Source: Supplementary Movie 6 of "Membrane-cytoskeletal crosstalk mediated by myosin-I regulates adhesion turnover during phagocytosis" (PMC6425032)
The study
The authors use mouse macrophages to test what two class 1 myosins, myosin 1e and myosin 1f (small motors that can bind both actin and the plasma membrane), do when cells take up antibody-coated targets through Fc receptors.

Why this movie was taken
It is part of the description of where these myosins are found. A living RAW264.7 mouse macrophage is filmed in a frustrated phagocytosis assay: the cell meets a flat IgG-coated coverslip that it cannot engulf, a 2D stand-in for a phagocytic target. It carries EGFP-FcγRIIA (an Fc receptor, which binds IgG) and mScarlet-myo1f. Imaging is by TIRF, which lights only a thin layer next to the coverslip. Left panel: EGFP-FcγRIIA in grey. Middle: mScarlet-myo1f in grey. Right: merge, receptor green and myo1f magenta; overlap appears white. No drug treatment is mentioned. The clock is minutes:seconds, from 00:00 to 03:15 over 40 frames, about 5 s apart. Scale bar 10 µm.

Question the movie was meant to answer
Where are the Fc receptor and myo1f at the cell's lower surface over time, and how do their distributions compare?

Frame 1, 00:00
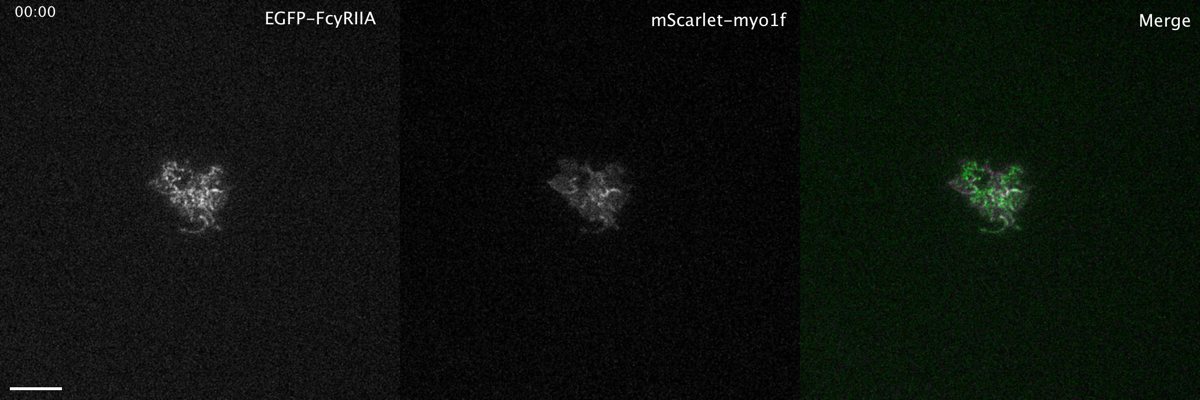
The macrophage has begun to grip a surface it will try to engulf and cannot: a flat, IgG-coated coverslip. From other work, Fc receptors that bind IgG cluster and are phosphorylated by Src-family kinases, and signalling through Syk, PI3K and Rho GTPases drives Arp2/3 actin assembly that pushes the membrane outward over the target, bringing new receptors onto fresh IgG. Myosin 1f could link that actin to the membrane, through a motor head that binds filaments and a tail that binds acidic lipids. The experiment asks whether it sits with the receptors or somewhere else, such as the advancing edge.

The cell is early in contact, with an irregular, lobed footprint only about 15 µm across and gaps where the membrane is not yet close to the glass. EGFP-FcγRIIA is concentrated in many small puncta and short strands, probably receptor clusters engaged with IgG, though membrane folds pressed to the glass could look similar. Myo1f is already at this membrane but spread more evenly, and it extends into a pointed protrusion and margins where receptor is sparse. Both label curved ridges along one side, probably ruffles or folds touching down, where doubled membrane would raise both signals. One frame cannot show whether the cell is spreading.

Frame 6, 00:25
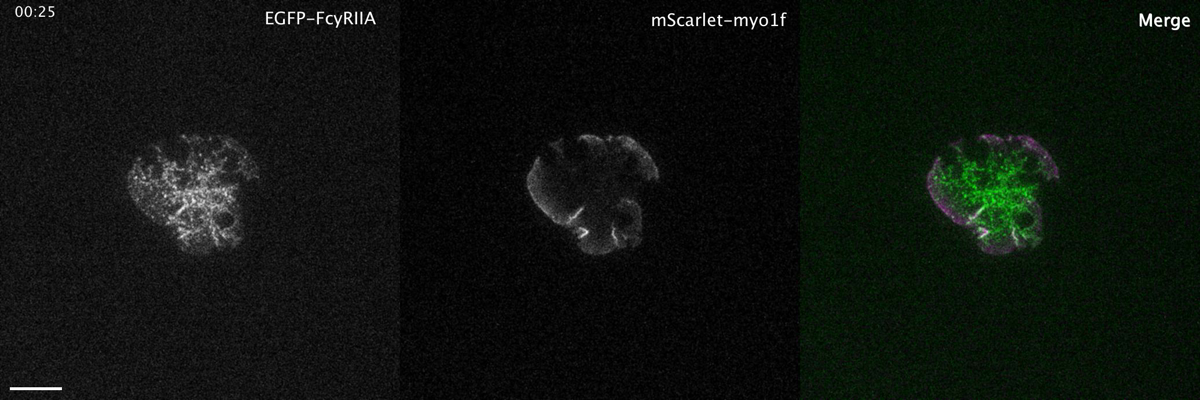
The macrophage is now spreading fast over the IgG, and myosin 1f has separated from most of the receptor and moved to the advancing edge. The footprint grows from about 15 to 25 µm across in 25 s, with some margins advancing 4–6 µm. That speed fits Arp2/3-driven protrusion, though actin is not labelled. Myo1f first forms a band along one flank, then marks separate tongues at the opposite margin that widen and nearly join into an arc.

Behind the front, myo1f fades while FcγRIIA stays in dense puncta. The membrane there is therefore still at the glass, so myo1f has probably left with disassembling or reorganised actin. Receptor puncta also occupy the newly covered flank, just behind the myo1f band, consistent with fresh IgG engagement as membrane arrives.

Both proteins remain together in short, bright strands at clefts between lobes, probably folded membrane, perhaps with retained actin.

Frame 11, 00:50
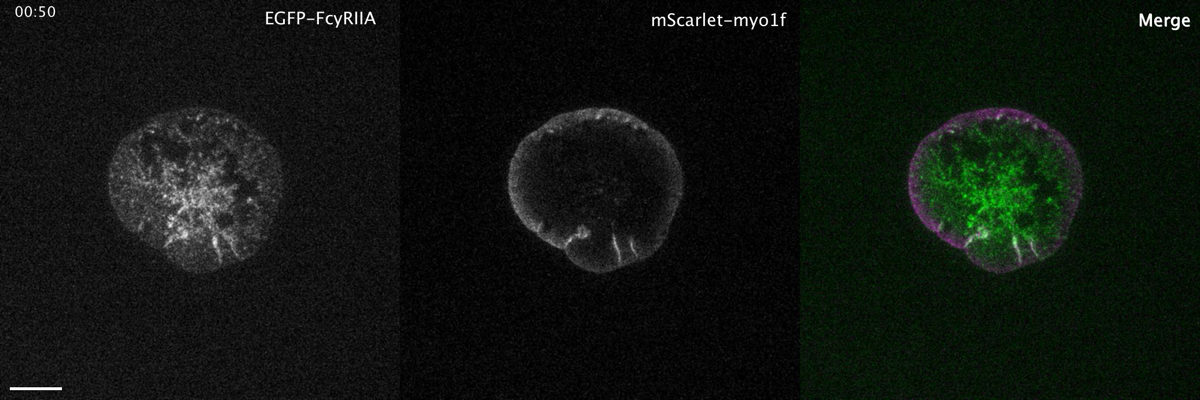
The macrophage's separate lobes have joined into one nearly circular front, so spreading is now radial, as a phagocytic cup would advance around a particle. The footprint grows steadily from about 24 to 33 µm across, roughly 0.18 µm/s at each edge. Myosin 1f's separate arcs join into a nearly continuous ring, a few micrometres wide and uneven in strength, that moves outward with the margin. It is therefore probably being lost behind the front and recruited anew at it, as expected if it binds newly assembled actin beneath the membrane.

The brightest FcγRIIA clusters form a branching central network where myo1f is reduced to faint specks, so receptor density alone does not set where myo1f goes. Yet the two meet at the ring: at 00:50 a first group of receptor puncta appears at its inner part, on the arc where the last tongues joined. Myo1f spots sit on the same places, already bright at 00:45 while the receptor is still gathering. These may be receptors clustering at new contact sites, or membrane trapped where the tongues closed.

One cleft closes around 00:35 with a brief myo1f-bright seam that then disperses. Other strands persist with both proteins, supporting membrane folds at lobe junctions.

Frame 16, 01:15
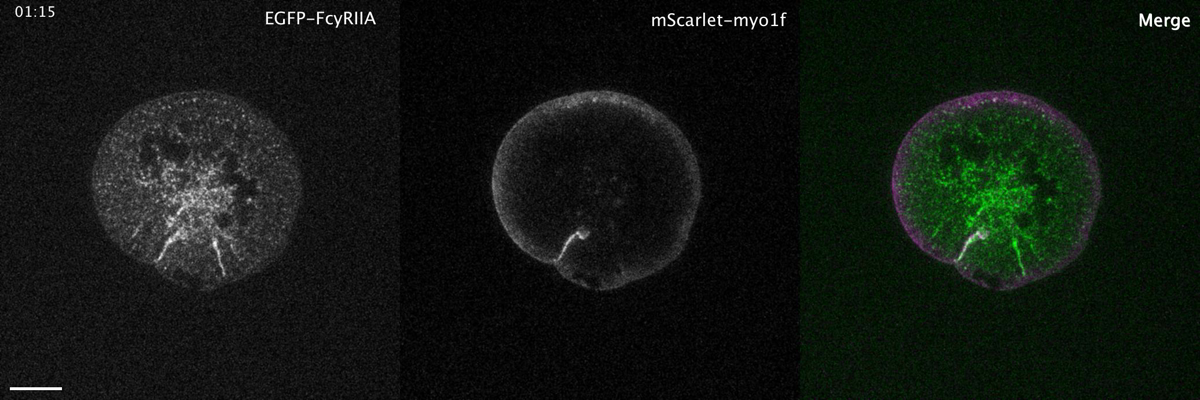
The macrophage keeps spreading radially but a little more slowly, its footprint growing from about 33 to 40 µm across (roughly 0.13 µm/s per edge). Myosin 1f travels with the margin as a softer, more even band, fading inward. The first receptor puncta at the ring stay where they formed while the front moves on, and they lose their myo1f by about 01:00 but keep their FcγRIIA. That supports turnover of myo1f with peripheral actin rather than stable attachment to receptor clusters. At 01:15 a new row of receptor puncta with matching myo1f begins to form behind the front on the same arc.

The strands between lobes lose myo1f one by one. Two short ones fade first, then a longer one drops within about 10 s, dim by 01:10 and gone by 01:15, although its FcγRIIA strand is undiminished. Doubled membrane alone therefore cannot explain myo1f there; the junction has probably lost actin or another binding partner. The strand that keeps both proteins still meets a notch in the margin, so that lobe junction has not smoothed out.

Between these junctions, the lobe's edge has weak, patchy myo1f and small gaps in both signals, so membrane there may be locally lifting from the glass.

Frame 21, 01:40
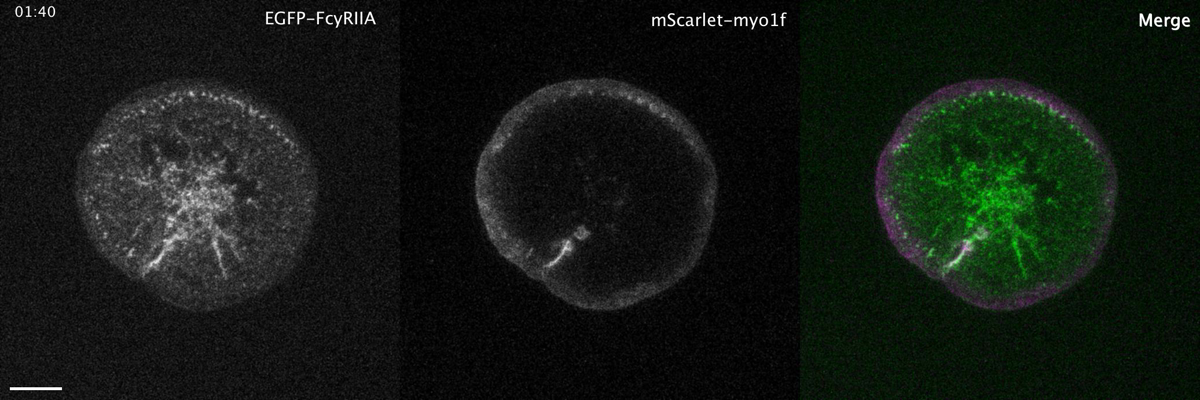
The macrophage is still spreading (about 40 to 46 µm across, roughly 0.12 µm/s per edge), and the zone just behind its front has become organised. The row of FcγRIIA puncta brightens from 01:20, about 3 µm behind the margin at the inner part of the myosin 1f band, then extends down both flanks. Myo1f forms coincident specks there, while the outermost band stays receptor-poor. The first puncta of the row already lose their myo1f by 01:40, as the front moves about 4 µm beyond them, whereas newer flank puncta still carry it. These may be receptor clusters at nascent podosome-like adhesions: podosomes form in macrophages on IgG in other work (PMC9329332), and myo1f is found in podosomes (PMC12772958). Small membrane buckles remain possible without an actin or adhesion marker.

The gaps at the patchy lobe edge fill by about 01:25, so that membrane regained close contact. The FcγRIIA strand that lost myo1f does not dim. If it is a fold, losing myo1f has not flattened it; alternatively it is now receptor held in place by IgG on the glass. The remaining myo1f strand separates from a small ring at its inner end, then thickens unevenly, perhaps as this junction also begins to reorganise.

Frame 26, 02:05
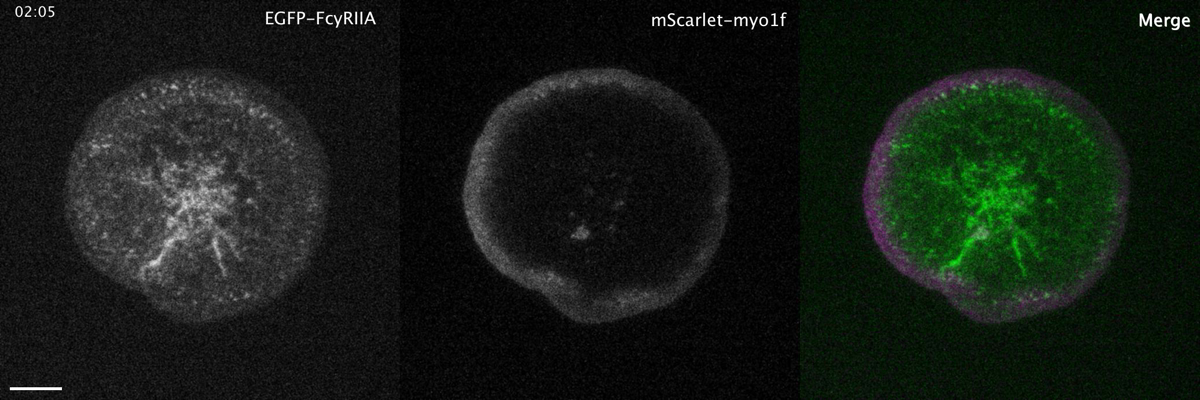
The macrophage is still spreading but slowing (about 46 to 50 µm across, roughly 0.09 µm/s per edge), and the last strand rich in myosin 1f has lost that protein. Myo1f disappears from its inner end first, leaving a short bright remnant near the margin by 01:50. This remnant becomes a diffuse patch, then blends into the peripheral band by 02:05. The FcγRIIA strand remains, repeating the earlier loss of myo1f without loss of receptor, probably as local actin disassembles or is reorganised. The margin's notch also remains, so losing myo1f has not yet smoothed that junction. The small ring at the strand's inner end condenses into a stable patch with both proteins, perhaps a separate, longer-lived actin structure or a trapped membrane pocket.

At the front, most myo1f specks fade into a smoother, still uneven, wider band (about 4 µm). The older FcγRIIA puncta persist where they formed, now 5–6 µm behind the margin and without myo1f. The focus softens in this interval and probably exaggerates the loss of a sharp row, but not the selective loss of myo1f. New puncta with myo1f specks appear along the notched lobe around 02:00–02:05, so the association moves on with the front rather than ending. Farther in, receptor-poor patches between the arms of the network largely fill, as receptor spreads in or membrane settles onto the glass.

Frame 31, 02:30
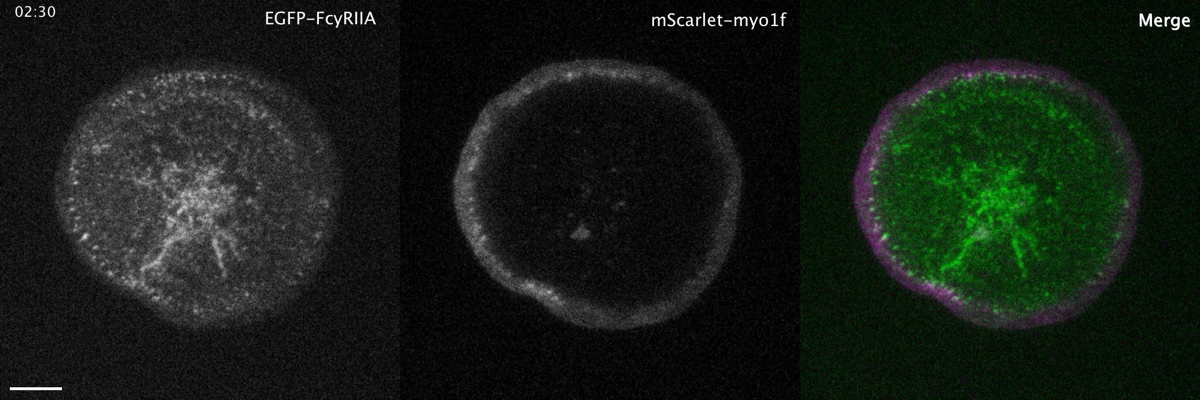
The macrophage is still spreading at nearly the same slow pace (about 50 to 54 µm across, roughly 0.08 µm/s per edge), and its front is building a further set of receptor puncta. From 02:10–02:15, FcγRIIA forms a sharper row along the flank beside the notch, at the inner part of the myosin 1f band, with coincident myo1f specks. Myo1f on these puncta peaks around 02:15–02:20 and is mostly gone about 15 s later. On the arc opposite the notch, a fresh row lies near the margin while an older arc lags several micrometres behind without matching myo1f. Puncta therefore form near the front and stay in place on the glass as it passes, while myo1f joins each for roughly 20–30 s. That fits short-lived nascent adhesions, though membrane buckles remain possible.

The notch now largely fills, with myo1f brightening there, probably because local protrusion catches up with its neighbours. The junction's FcγRIIA strand persists, so margin smoothing does not require its loss. The myo1f ring becomes more continuous and starts to narrow along the notched lobe, while the central patch barely changes, marking a longer-lived pool.

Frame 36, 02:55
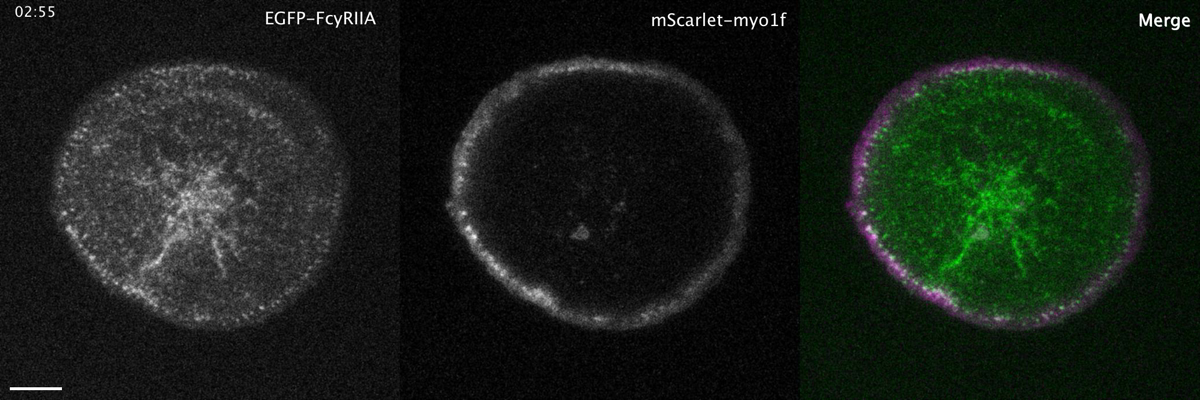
The macrophage's spreading is close to stalling along much of its front, and the myosin 1f zone is compacting. The footprint widens only from about 54 to 56 µm across (roughly 0.04 µm/s per edge), mostly on the side opposite the receptor-rich flank. Along the notched lobe the outer margin hardly moves while the inner border of myo1f keeps moving outward, narrowing the band from about 5 to under 3 µm; on the receptor-rich flank it narrows from about 4 to 3 µm. Myo1f is therefore probably still lost at the rear as fresh recruitment at the edge slows, as expected if Arp2/3-driven assembly is weakening.

The band also brightens into a row of myo1f beads, strongest from 02:45, matching FcγRIIA puncta that now multiply close to the margin around most of the cell. Nascent adhesions or actin bundling at a paused edge could explain this, as could membrane buckling under rising tension. The older FcγRIIA arc still lacks myo1f, supporting association only near the front. The central myo1f patch and receptor network persist.

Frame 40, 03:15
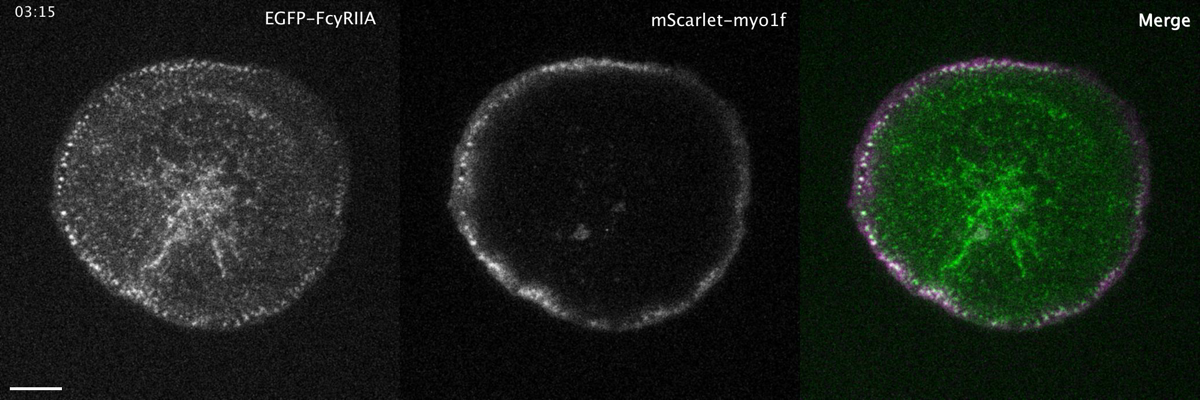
The macrophage has essentially stopped spreading, its footprint holding at about 57 µm, and its paused edge is now organising the receptor. Along the receptor-rich flank, FcγRIIA puncta sharpen and brighten into a nearly single-file row, mostly 1–2 µm apart and just inside the margin. Most hold their positions from about 03:00. This stability fits adhesions maturing once the front stops passing over them, though regularly buckled membrane remains possible without an actin or adhesion marker.

Myosin 1f now stays with these puncta: its signal on them reaches a plateau at 03:00 and holds to the end while FcγRIIA continues to build. Earlier puncta lost myo1f within about 20 s as the front left them behind, so its release probably depends on the actin front moving away rather than on the age of the punctum. Between puncta the band dims in places and becomes more broken. It thins to a fine line along the arc opposite the notch, while a faint haze extends inward behind the row on part of the receptor-rich flank, so compaction is not uniform. Peripheral actin is probably being remodelled as protrusion ends.

The receptor network and small central myo1f patch persist. Overall, FcγRIIA occupies the whole contact, whereas myo1f mainly follows the edge and shares its receptor puncta.

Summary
A macrophage that meets IgG it cannot engulf spreads over it as if building a phagocytic cup. From other work, Fc receptor signalling drives Arp2/3 actin assembly, which pushes membrane onto fresh IgG; actin is not labelled here. At 00:00 the footprint is lobed, about 15 µm across, and both proteins share much of it. By 00:25 myosin 1f has moved to the advancing margins, and by 00:50 the lobes have merged into one circular front with a nearly continuous myo1f ring. The ring travels outward and fades behind, so myo1f is probably lost there and recruited anew at the edge. FcγRIIA covers the whole contact, densest in a lasting central network. Strands between lobes lose myo1f (by 02:05) while their receptor stays. From 00:50, and in repeated rows from 01:15, receptor puncta form at the ring's inner part together with myo1f; they stay in place on the glass, and those the front leaves behind lose myo1f. Spreading slows from roughly 0.18 to 0.04 µm/s per edge and stops near 57 µm by 03:15, when the ring is narrow and beaded, and puncta line the margin and keep their myo1f.

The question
FcγRIIA occupies the whole contact, as central clusters, fine puncta and peripheral rows; myo1f concentrates at the leading margin and is faint over most of the centre. At that broad scale they differ, but at the front they colocalise: receptor puncta there carry myo1f more often than neighbouring membrane at the same depth (about 75% against 50% late in the movie), most strongly from 02:45. They also overlap in early strands (00:00–01:50) and in a small central patch. The bright receptor network with almost no myo1f shows that leakage between channels does not create the overlap. The authors' second cell likewise shows myo1f-rich receptor puncta in a moving ring. The 00:50 and 02:30 frames show the separation best; 01:25 and 03:15 show the peripheral overlap. The movie does not show what recruits myo1f, what it does, or whether it binds receptor, and TIRF misses membrane away from the glass.

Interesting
1. Receptor puncta form near the front and stay put; myo1f joins each for roughly 20–30 s while the front moves, but remains once it stalls (spacing then mostly 1–2 µm). They could be podosome-like adhesions or membrane buckles. Actin teeth in phagocytic cups mostly move forward with the rim (PMC8585483), whereas these rows advance by adding new puncta. The timing is clear, the identity uncertain. Film actin and vinculin or paxillin with a general membrane marker.

2. Strands at lobe junctions lose myo1f, one within about 10 s, yet their receptor barely changes to the end. Either folds remain after their actin is lost, or receptor is pinned by IgG after the membrane flattens. The order is secure, the cause a guess. Image actin, myo1f and a membrane dye together, and stabilise actin with jasplakinolide.

3. As spreading stalls, the myo1f band narrows (about 5 to under 3 µm on one lobe, 4 to 3 µm on a flank) and becomes beaded. Weaker Arp2/3 assembly or rising membrane tension could explain this; I am moderately sure of the timing, not the cause. Measure tension with Flipper-TR and myo1f turnover by FRAP, then inhibit Arp2/3 with CK-666 during spreading.

